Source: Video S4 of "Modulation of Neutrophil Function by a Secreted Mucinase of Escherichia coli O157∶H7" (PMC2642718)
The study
The authors ask whether StcE, a protease secreted by the gut pathogen E. coli O157:H7 that acts on mucin-type glycoproteins, has any effect on human neutrophils. They use purified StcE, a proteolytically inactive point mutant (E435D) and control proteins, and test several neutrophil functions in culture.

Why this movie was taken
It is a control in a set of six time-lapse movies covering three protein treatments, each with or without the chemokine interleukin-8 (IL-8). Primary neutrophils from human blood were plated on a fibrinogen-coated dish with human serum albumin (HSA, 12.5 µg/mL by the video legend) for 30 min at 37°C; IL-8 was present for the last 5 min. HSA controls for added protein; no StcE or E435D is present. IL-8 was not applied as a gradient. Single panel, grey-scale phase contrast, 20× objective, no fluorescent marker. One frame every 15 s for 10 min (41 frames). No clock or scale bar is visible in the first and last frames.

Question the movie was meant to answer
How do HSA-treated neutrophils behave on fibrinogen with IL-8 over 10 min, in movement, shape and attachment?

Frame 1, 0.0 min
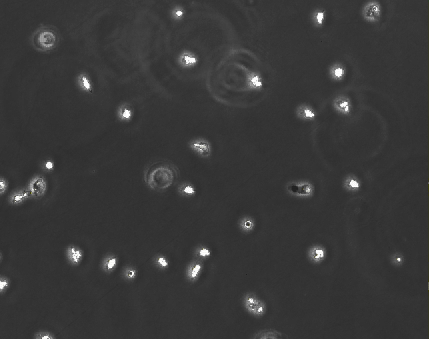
Human neutrophils patrol tissue by crawling, and here they meet two cues. In other work, IL-8 binds CXCR1 and CXCR2, whose Gi signalling drives actin assembly at a leading edge while myosin II contracts the rear, and also activates β2 integrins, chiefly Mac-1, which grip fibrinogen. Crawling requires that grip to form in front and release behind. Because IL-8 is uniform here, any migration should be undirected chemokinesis. Neutrophils also carry mucin-type glycoproteins such as CD43, possible StcE targets, but these cells received only albumin, so they set the baseline for movement, shape and attachment.

After about five minutes in IL-8, the population is mixed. Roughly thirty cells lie scattered, mostly singly, with a few touching. Many are compact and strongly phase-bright, so they are probably still thick rather than spread flat. Others are elongated or wedge-shaped, including the one just above the centre of the field, which suggests that they have already polarised. A few appear as blurred, ringed discs out of focus, probably floating above the substrate and not attached. The small round bodies with dark centres may be rounded neutrophils or contaminating blood cells. A single frame cannot show which cells are crawling or how firmly they hold on.

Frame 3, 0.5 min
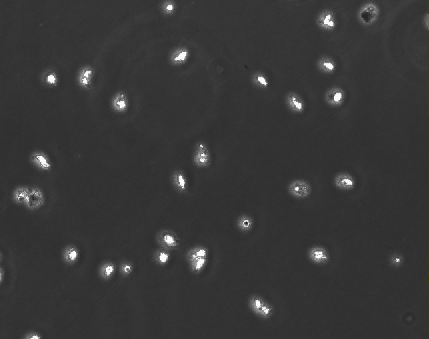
Within 30 s, many neutrophils have remodelled and moved, so this baseline population is actively motile in uniform IL-8. Several cells advance roughly half a body length or more. The cell below the central wedge-shaped one moves and elongates, while the wedge-shaped cell swings its long axis round. Near the left edge, a compact bright cell has become elongated as it moved. Such turning probably reflects actin protrusion on a new side, with contraction and integrin release elsewhere. Directions differ between cells, and a few small bodies barely shift, which argues against stage drift, though several upper neighbours move alike.

Some cells change thickness: the cell at upper right develops a darker centre, consistent with local flattening. The ringed discs were gone or elsewhere within 15 s, too fast for crawling, supporting the idea that they float. Two additional cells are now in focus, at upper left and lower centre. They may have settled, but attachment remains unproven.

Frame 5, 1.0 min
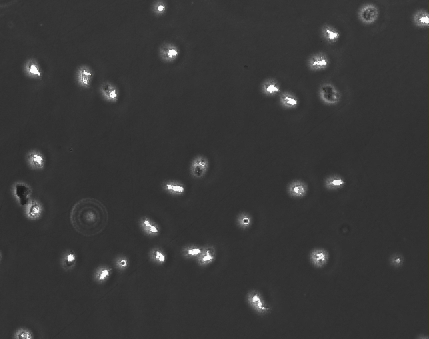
Most neutrophils keep moving, although about a third barely shift in these 30 s, and single cells alternate between compact and flatter states. Two of the fastest, one at upper left and one leaving a neighbour at lower centre, cover about a body length. Just below the field's centre, the elongated cell rounds up and then extends along a new, nearly horizontal axis, so its polarity is probably being rebuilt. Contacts are brief: the overlapping pair at lower centre becomes two cells side by side, while two cells at upper right draw together.

In the pair near the left edge, one cell turns strongly phase-dark as its partner slides round it, and an upper-right cell becomes a dark-centred ring. Both probably thinned as integrins gripped more fibrinogen, although refocusing could contribute. Nearly all the moving cells shift leftward, so gentle flow may add to crawling, but the near-stationary cells rule out a shift of the whole field.

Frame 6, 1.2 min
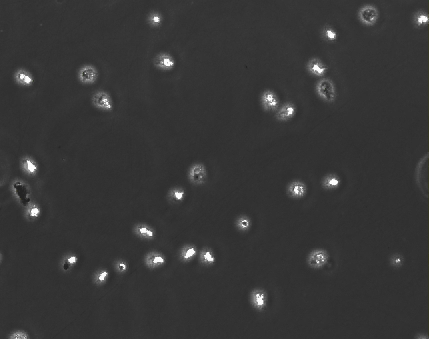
The neutrophils now share a movement: in 15 s, nine clearly shift downward and none upward. The two small ringed bodies, near the centre and at lower left, also shift down, while a small far-right cell and about half the neutrophils hardly move. Flow carrying loosely held cells therefore probably accounts for much of this step, including upper cells that move half a body length or more, on top of any crawling.

Shape still changes cell by cell. Near the upper left, one cell becomes a teardrop with a broad, dim side and a bright, pointed end. The point lies across its down-and-left path, not behind it, so front and rear cannot be assigned from this shape. Its upper neighbour loses its bright bar and becomes a round, grainy disc, probably flattening. The lowest central cell loses its side projection and becomes compact, as expected if myosin II contraction and integrin release freed a tail. The strongly dark cell near the left edge stays dark, favouring sustained thinning over a momentary focus change. Contacts remain transient: the lower-central pair separates as two upper-right cells meet.

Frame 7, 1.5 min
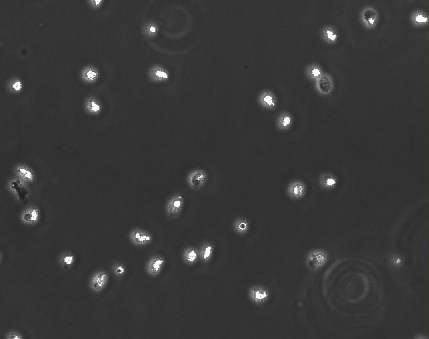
The neutrophils reverse their shape changes within 15 s while the shared downward movement goes on. The teardrop cell at upper left moves left and slightly down, then becomes compact with a concentrated bright core, probably as contraction outpaced protrusion. Its upper neighbour regains a bright centre while barely moving, so the flattening inferred in the last note was brief or partly a focus effect. By contrast, the cell below left of the field's centre elongates along its downward path, with a broad, dim lower side that may be actin-driven protrusion, although its path runs with most other moving cells.

Contacts are still exchanged: at the left edge, the dark cell stays nearly in place as one partner leaves and another reaches it, suggesting firmer attachment. One upper-right pair overlaps and another separates.

Bright cores lie toward the right side of many cells, moving or still and whatever their path, so an optical asymmetry, rather than a thick rear, may set that pattern. New out-of-focus rings are probably more floating cells, evidence that not every cell is attached.

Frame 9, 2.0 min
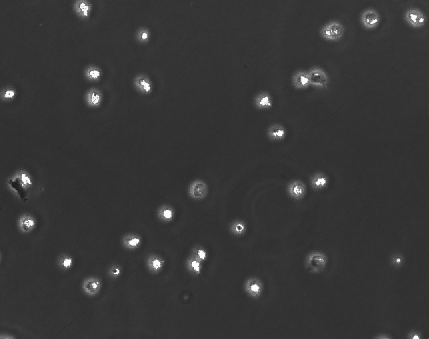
The neutrophils switch between compact and spread forms while most moving cells still head left, many of them downward as well. The small ringed bodies near the centre and at lower left take the same heading, so flow probably adds to crawling, but a few cells go the other way, including the lowest central cell, which moves upward. At upper left, the former teardrop cell also edges upward, closing on the neighbour directly above it. The cell to their right instead covers about a body length left and downward. Near the centre, the cell that was extending downward continues along that path but rounds up, probably as myosin II contraction pulled its body together. Its upper-right neighbour also moves downward, yet becomes a dim, grainy disc, consistent with flattening. Two cells at the upper right also broaden, so spreading and rounding are not synchronised across the population.

The upper-right pair stays in contact and swings from upright to horizontal, its flat, dark member rising beside its compact partner, and the lower-central pair meets again. At the left edge, a bright cell moves over the upper side of the dark, thinned one.

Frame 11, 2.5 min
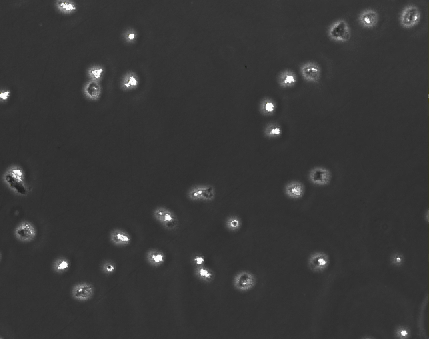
The neutrophils are still moving, and more of them are now spread thin on fibrinogen. At upper right, one cell turns from a grainy oval into a broad, dark-centred triangle while moving slightly right, and its neighbour at the corner widens and dims. The former teardrop cell, now the lower of the vertical pair at upper left, flattens by 2.2 min and stays flat as it meets its partner. Nearby cells stay bright and compact, so refocusing alone is unlikely; integrin grip with actin-driven spreading probably explains the thinning. A lower-right ring regains a bright core, so the process still reverses.

Near the centre, a round, grainy disc and its compact lower-left neighbour both elongate, the disc horizontally and the neighbour obliquely, suggesting renewed polarity. The upper-right pair separates, while two cells below it draw together. At the left edge, the dark, thinned cell shifts up and left with the bright cell lying over it and changes outline, so the two are probably in close contact.

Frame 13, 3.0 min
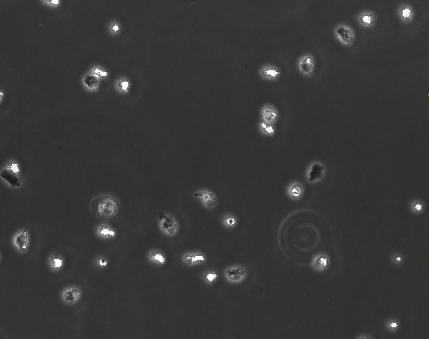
Two neighbouring neutrophils near the centre now show the clearest front–rear polarity so far. The horizontally elongated one moves right and downward, drawing its left side into a thin, dark projection behind a broad body. Its lower-left neighbour advances the same way with a dark knob behind, which shrinks within 15 s as the body flattens. These are probably uropods, with actin pushing the front while myosin II contraction and integrin release pull in the rear. Here the projections trail the path, so optical asymmetry is a weaker explanation.

Most other moving cells head left, so these opposite paths favour crawling over flow alone. Spreading and rounding still coexist: the flat corner cell at upper right becomes compact, while a cell right of centre turns very dark and stays so, much like the thinned cell at the left edge. A lower-central cell leaves its partner leftward as it elongates, and the two cells that drew together at upper centre now overlap. Ringed floating cells still come and go between frames.

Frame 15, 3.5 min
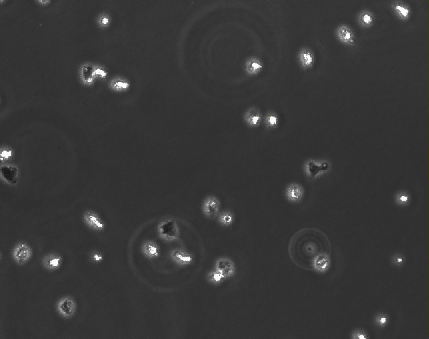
The neutrophils keep crawling while each makes and retracts its own projections. Near the centre, the cell with a thin dark tail has lost it within 15 s. By 3.5 min it is a rounder, grainy body further along its path, as expected if contraction and integrin release brought in a uropod. Its lower-left neighbour barely advances and turns dark, so it probably thinned. The isolated dark cell right of centre instead pushes a knobbed projection rightward while its body hardly moves. This could be a new protrusion or a tail held by adhesion.

A cell left of centre moves left and upward with a broad, dim side ahead and a bright bar trailing. The bar has swung into line with its path, which fits polarity, but the path runs with the general drift and most cells' bright cores lie on that same side, so this is weaker evidence than a shed tail. Two upper-right cells regain bright cores, so spreading still reverses.

The upper-central pair separates as the lower-central pair overlaps. At the left edge, the bright cell leaves the dark, thinned cell behind, showing that the two are separate.

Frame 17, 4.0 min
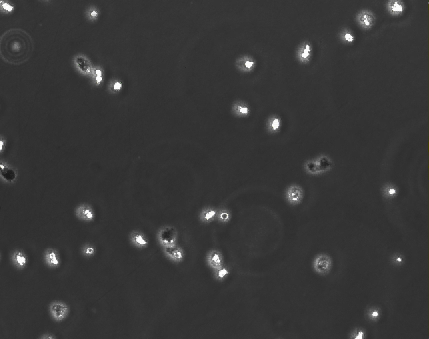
Most neutrophils stay at the surface and keep crawling or edging along it while fluid probably sweeps past them. One ringed, out-of-focus cell appears progressively further up and left at each 15 s step. If it is the same floating cell, it travels far faster than any crawler, so the others are held at the surface or lie in slower fluid beside it. Many crawlers also head left, so flow may bias them, but several cells barely move and the upper-central pair goes on separating.

The dark cell right of centre changes most tellingly: its knob enlarges into a second lobe as the original body shrinks. This favours a new protrusion over the held tail I considered earlier, probably with actin-driven spreading on the right.

Left of the central contacts, one cell advances left and upward with its bright core on the trailing side, the usual side for cores here. The central cell that lost its tail rounds up brightly, whereas a lower-right cell flattens into a grainy disc. The dark cell below left of centre now touches its neighbour, and the lower-central pair rotates while still in contact.

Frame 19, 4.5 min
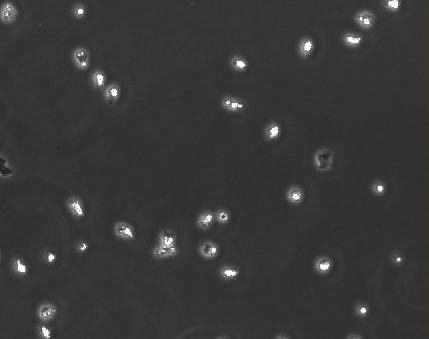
The dark neutrophil right of centre has completed one crawling step. By 4.2 min its left lobe is shrinking into the newer right lobe, and by 4.5 min one body remains there, supporting protrusion first and rear withdrawal afterward. Actin probably extended and anchored the front before myosin II contraction and integrin release brought in the rear.

Adhesion also shifts at contacts. The lower-central pair separates by 4.2 min: one cell flattens into a dark-centred disc while the other elongates and moves right. Left of them, the dark member of the touching pair regains a bright core, so close contact does not prevent its thinning from reversing; its partner turns horizontal beneath it.

Spreading remains unsynchronised. The corner cell at upper left flattens within 15 s as the lower-right disc regains its bright core. Two left-of-centre cells continue left and upward with bright cores on the trailing side, along the heading most moving cells share, so flow may help carry them. The small far-right cell stays put, which rules out stage drift.

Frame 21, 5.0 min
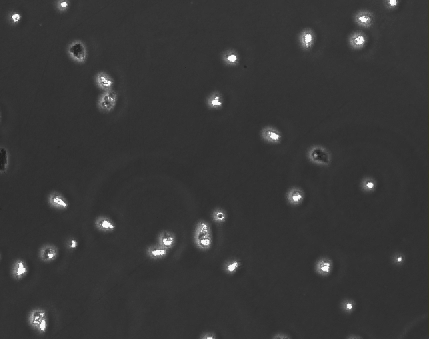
Two neutrophils left of centre travel left and upward together, each covering about a body length, in nearly identical steps. Cells crawling independently in uniform IL-8 would seldom match so closely, so gentle flow probably carries both, although each has a broad, dim side ahead and a bright core behind. That core position is common to most cells here, so it is weak evidence that they hold a polarity. Several small, compact cells also shift leftward with little shape change, but the lowest central cell moves right and upward and others stay put, so grip varies.

Spreading does not stop movement. At upper left, a grainy cell darkens in two steps while moving upward and left, probably gripping more fibrinogen, whereas the flattened corner cell recontracts to a small bright body within 30 s. The dark cell right of centre stays thin but edges back left, so its rightward step was not sustained.

Contacts form again: two lower-central neighbours approach each other, touch at 4.8 min and overlap by 5.0 min, and a bottom-left pair overlaps too.

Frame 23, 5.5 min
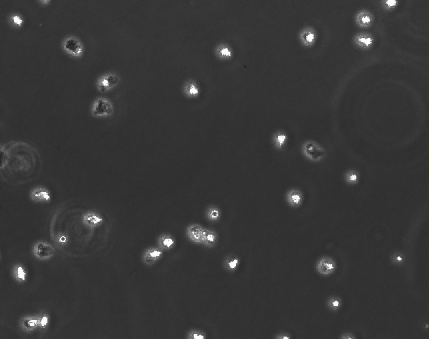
The neutrophils keep moving at different speeds while adhesion and shape change cell by cell. One upper-central cell moves more than a body length left and upward in 30 s, while the two left-of-centre cells travel on leftward, probably still helped by flow. The cell just right of centre instead moves right and down as it contracts, which flow cannot explain.

In the upper-left pair, the lower cell moves down and left while darkening into a flat, broad body, and its partner extends a dark lobe on the right. Both probably spread as actin protruded and integrins gripped fibrinogen. The lower-central pair swings from vertical to horizontal through a rounded cluster without separating. Ringed floating cells pass over the upper-right pair and disappear within 15 s while the pair stays in place, so it is probably attached.

The small ringed body near the centre edges left, as does another at lower left, while the small far-right cell stays put. The ringed bodies are probably loosely held and nudged by flow, so they report its heading.

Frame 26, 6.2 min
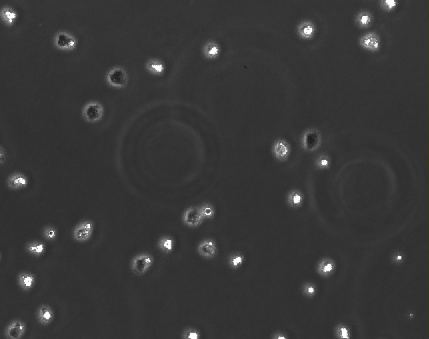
Flat neutrophils crawl apart in different directions while other, compact cells share one path. In the upper-left pair, the upper cell's dark right lobe enlarges until, by 6.0 min, the whole body lies there, thin and dark. This fits actin protrusion gripping fibrinogen before the rear withdraws, and its flat partner moves down and left.

The lower-central pair separates by 5.8 min and both cells thin. One then climbs to touch the small ringed body as the other moves down. The dark cell right of centre moves upward without rounding up, so spreading need not stall crawling. Thinning still reverses, as a lower-left cell regains its bright core by 5.8 min.

The upper-central cell covers about two body lengths left and upward. Two compact, widely separated cells on the right take almost identical left-and-upward steps without changing shape, so flow probably carries weakly attached cells. One of the two cells that had drifted left together now turns downward and broadens, so it has probably gripped and begun to crawl.

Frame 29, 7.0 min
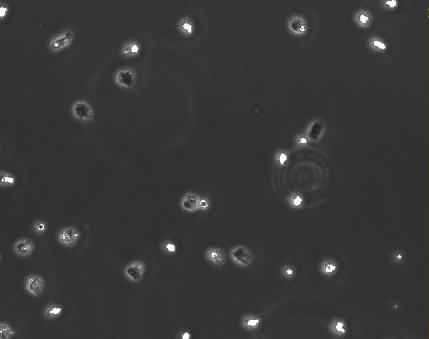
The neutrophils split more clearly into firmly gripping crawlers and weakly held cells that flow probably carries. Several compact cells, including two in the upper part of the field and one at lower right, take steady, similar steps left and upward, and a drifting speck takes the same diagonal. A faint floating body, if followed correctly, races along it too, while other cells stay put, so stage drift is ruled out.

By contrast, the two flat cells at upper left move apart, one right and one left, without rounding up. The dark cell right of centre elongates upward and right while a small compact cell slides past it the opposite way. These paths fit integrin-anchored, actin-driven crawling.

Spreading still varies: a bright lower-central cell flattens into a broad, dark disc within about 30 s, and two lower-left cells also flatten. Meanwhile, the grainy cell right of centre and another at upper right contract into bright bodies, probably through myosin II. The ringed body keeps contact with its flat neighbour as both move upward.

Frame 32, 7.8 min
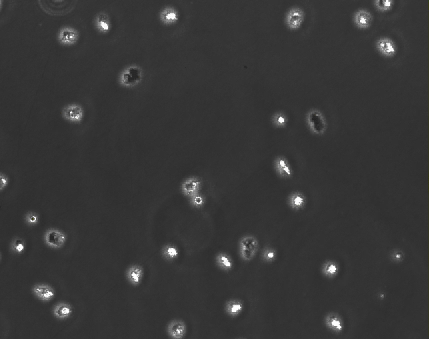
The neutrophils keep gripping and crawling independently while flow probably carries their loosely held neighbours. The small compact cell that slid past the dark cell right of centre now leaves it in nearly equal left-and-upward steps, and a bright cell below takes a similar path toward the flat lower-central disc. Nearby, others resist this course: an elongating cell moves downward, another stays put, and two lower-central cells move right, one upward and one downward.

Spreading reverses without stopping movement. The lower-central disc elongates and regains texture while its neighbour contracts to a bright core. At upper left, one flat cell brightens as it moves left, but its partner stays thin and edges right. The elongated cell above rounds up by 7.8 min, probably through myosin II contraction.

The central grainy cell climbs with the ringed body still touching, suggesting adhesion, though flow could help.

Of the two compact cells drifting together near the top, the fast one followed since 5.5 min keeps rising, while its neighbour slows and stops rising after 7.5 min. Shared flow alone cannot explain that split, so the neighbour probably gripped the surface.

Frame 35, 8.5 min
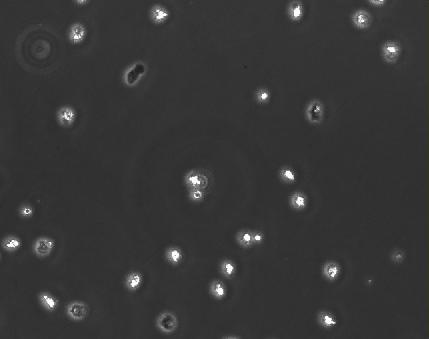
Contact with an anchored neutrophil seems to hold back a weakly attached one. A small bright cell drifts left and up until it meets the flat lower-central cell at 8.0 min, and its steps then shorten, while the isolated compact cell above and a lower-right speck keep an even pace on the same diagonal. Slowing flow is therefore less likely than cell–cell adhesion, although its own grip on fibrinogen may have strengthened. Its flat partner regains a bright core by 8.2 min and is compact by 8.5 min, probably through myosin II contraction; one case cannot show that contact triggered it.

Crawlers still move against the drift: a cell right of centre goes down and right, and a lower-left cell flattens while moving right. The upper-left flat cell elongates into two dark lobes, as in the earlier front-first crawling step. Beside the lower-central pair, one cell moves down as another climbs toward it. A small out-of-focus ring beside the central pair is probably another unattached body.

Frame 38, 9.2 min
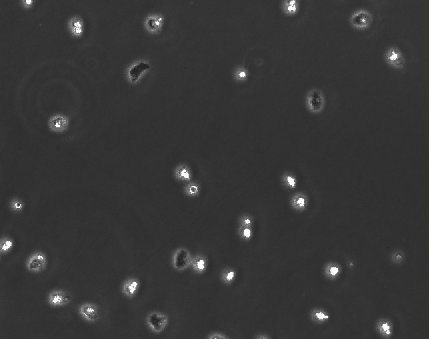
The neutrophils keep spreading and crawling across, or against, the weak flow, and a tethered cell now reveals that flow. The small bright cell held by its lower-central partner pivots from its right side to directly above it, while the partner shifts only slightly. It travels less far than the isolated compact cell above, which strengthens the case for cell–cell adhesion.

Left of that pair, a bright cell becomes a dark, flat disc by 9.0 min, before a crawling neighbour reaches it at 9.2 min. Contact therefore did not trigger this thinning; integrin grip and actin spreading probably did. Near the top, another cell moves down against the drift, its lower side flattening first before the whole body thins, consistent with a front-led change. At upper left, the flat cell's two lobes merge into one crescent as it edges rightward.

A ringed body at upper left at 8.8 min may be the compact cell seen farther along the drift at 9.0 min. If so, its shorter next step suggests settling, though not firm attachment.

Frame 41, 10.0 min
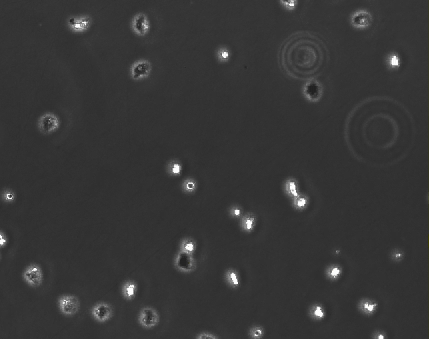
The neutrophils end the 10 minutes still motile, still changing shape, and attached to very different degrees. Compact cells near the top and at lower right keep taking similar left-and-upward steps, probably carried by flow, while three lower-left cells move down or right against it. One of these, with a bright narrow rear at 9.8 min, becomes a broad grainy disc, and another thins as it moves right, consistent with integrin-anchored, actin-driven crawling.

Contacts loosen and form anew. The tethered small cell pulls up and left from its partner, so their adhesion was temporary. A bright cell instead rounds the flat disc at lower centre from its right side to its top, while the disc barely shifts; crawling and a flow-driven pivot both fit. Right of centre, a cell moves down, touching its neighbour by 9.8 min.

The upper-left crescent regains texture as its upper neighbour thins, so spreading remains reversible. This HSA baseline is thus dynamic, with mixed adhesion and no uniform arrest.

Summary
Neutrophils crawl by extending actin at the front, gripping fibrinogen through β2 integrins (chiefly Mac-1), then contracting and releasing the rear. IL-8 is known to activate both; none of these molecules is labelled here. At 0.0 min most cells were compact and phase-bright, some already elongated. Within 0.5 min many were moving and turning. From the start, most moving cells headed left, and between 1.0 and 2.0 min many shifted downward together with two small ringed bodies, so flow probably carried much of that movement. Polarity was clearest at 3.0–3.5 min, when central cells trailed and then lost tail-like projections. Between 3.5 and 4.5 min a dark cell right of centre extended a new lobe and drew its body into it. Cells repeatedly flattened and rounded up: few were flat at 2.0 min, about a third at 2.5–3.0 min, few again at 4.5–5.5 min, and about 40% at 10.0 min. After about 4 min, matched left-and-upward steps marked weakly held cells, while others crossed or opposed them. Contacts formed and broke throughout, and motility and shape change continued to 10.0 min.

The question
HSA-treated neutrophils with IL-8 stay motile, change shape and attach to different degrees; they do not stop together. The movie answers this partly. Shape change is clear (0.0, 2.5, 7.0 and 10.0 min, with the crawling step at 3.5–4.5 min). Active movement is convincing for cells opposing the drift (3.0, 5.5, 8.5 min), but only about one step in seven or fewer goes clearly rightward, and flow confuses the speed and persistence of the rest. Attachment is only inferred: a small cell at far right barely travels and the background is fixed, ruling out stage drift, while ringed cells float past.

The companion movies sharpen this limit. HSA cells without IL-8 also show a shared drift, there rightward, and similar step sizes, so this pair shows no clear IL-8 effect on speed. In the StcE and E435D movies there is little shared drift and steps are about half as long or less, with the inactive mutant as slow as StcE. The larger steps in HSA may therefore partly reflect flow, and one field per treatment cannot assign the difference to StcE activity.

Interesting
1. Flattening is reversible and comes in waves, near 2.5–3.0 min and again late. Cells may be cycling integrin grip. Reversal is fairly certain; the waves rest on a count of about 25 cells in one field, and focus may contribute. Late flattening also rises in HSA without IL-8, so it need not be an IL-8 response. Test with interference reflection microscopy and Mac-1 blockade.

2. The two small ringed bodies, near the centre and at lower left, turn downward at 1.0–2.0 min and later left and upward, and the neutrophils' average heading turns with them, most closely in the up–down direction. The lower-left body also more than doubles its speed after 3.5 min. They probably report a changing flow that moves weakly held cells. Shared drift is well supported; whether shear also steers the crawlers is a guess. Test with tracer beads, a sealed chamber and controlled flow.

3. A small cell slowed on meeting a flat neighbour at 8.0 min, pivoted around it by 9.2 min and left by 10.0 min. This suggests brief cell–cell adhesion, perhaps L-selectin binding PSGL-1, a pairing known between leukocytes [PMC5437312]; PSGL-1 is a mucin-like glycoprotein [PMC3581448] that StcE might affect. Tethering is moderately supported by one case; the molecules are speculative. Test with blocking antibodies under flow, comparing StcE with E435D.

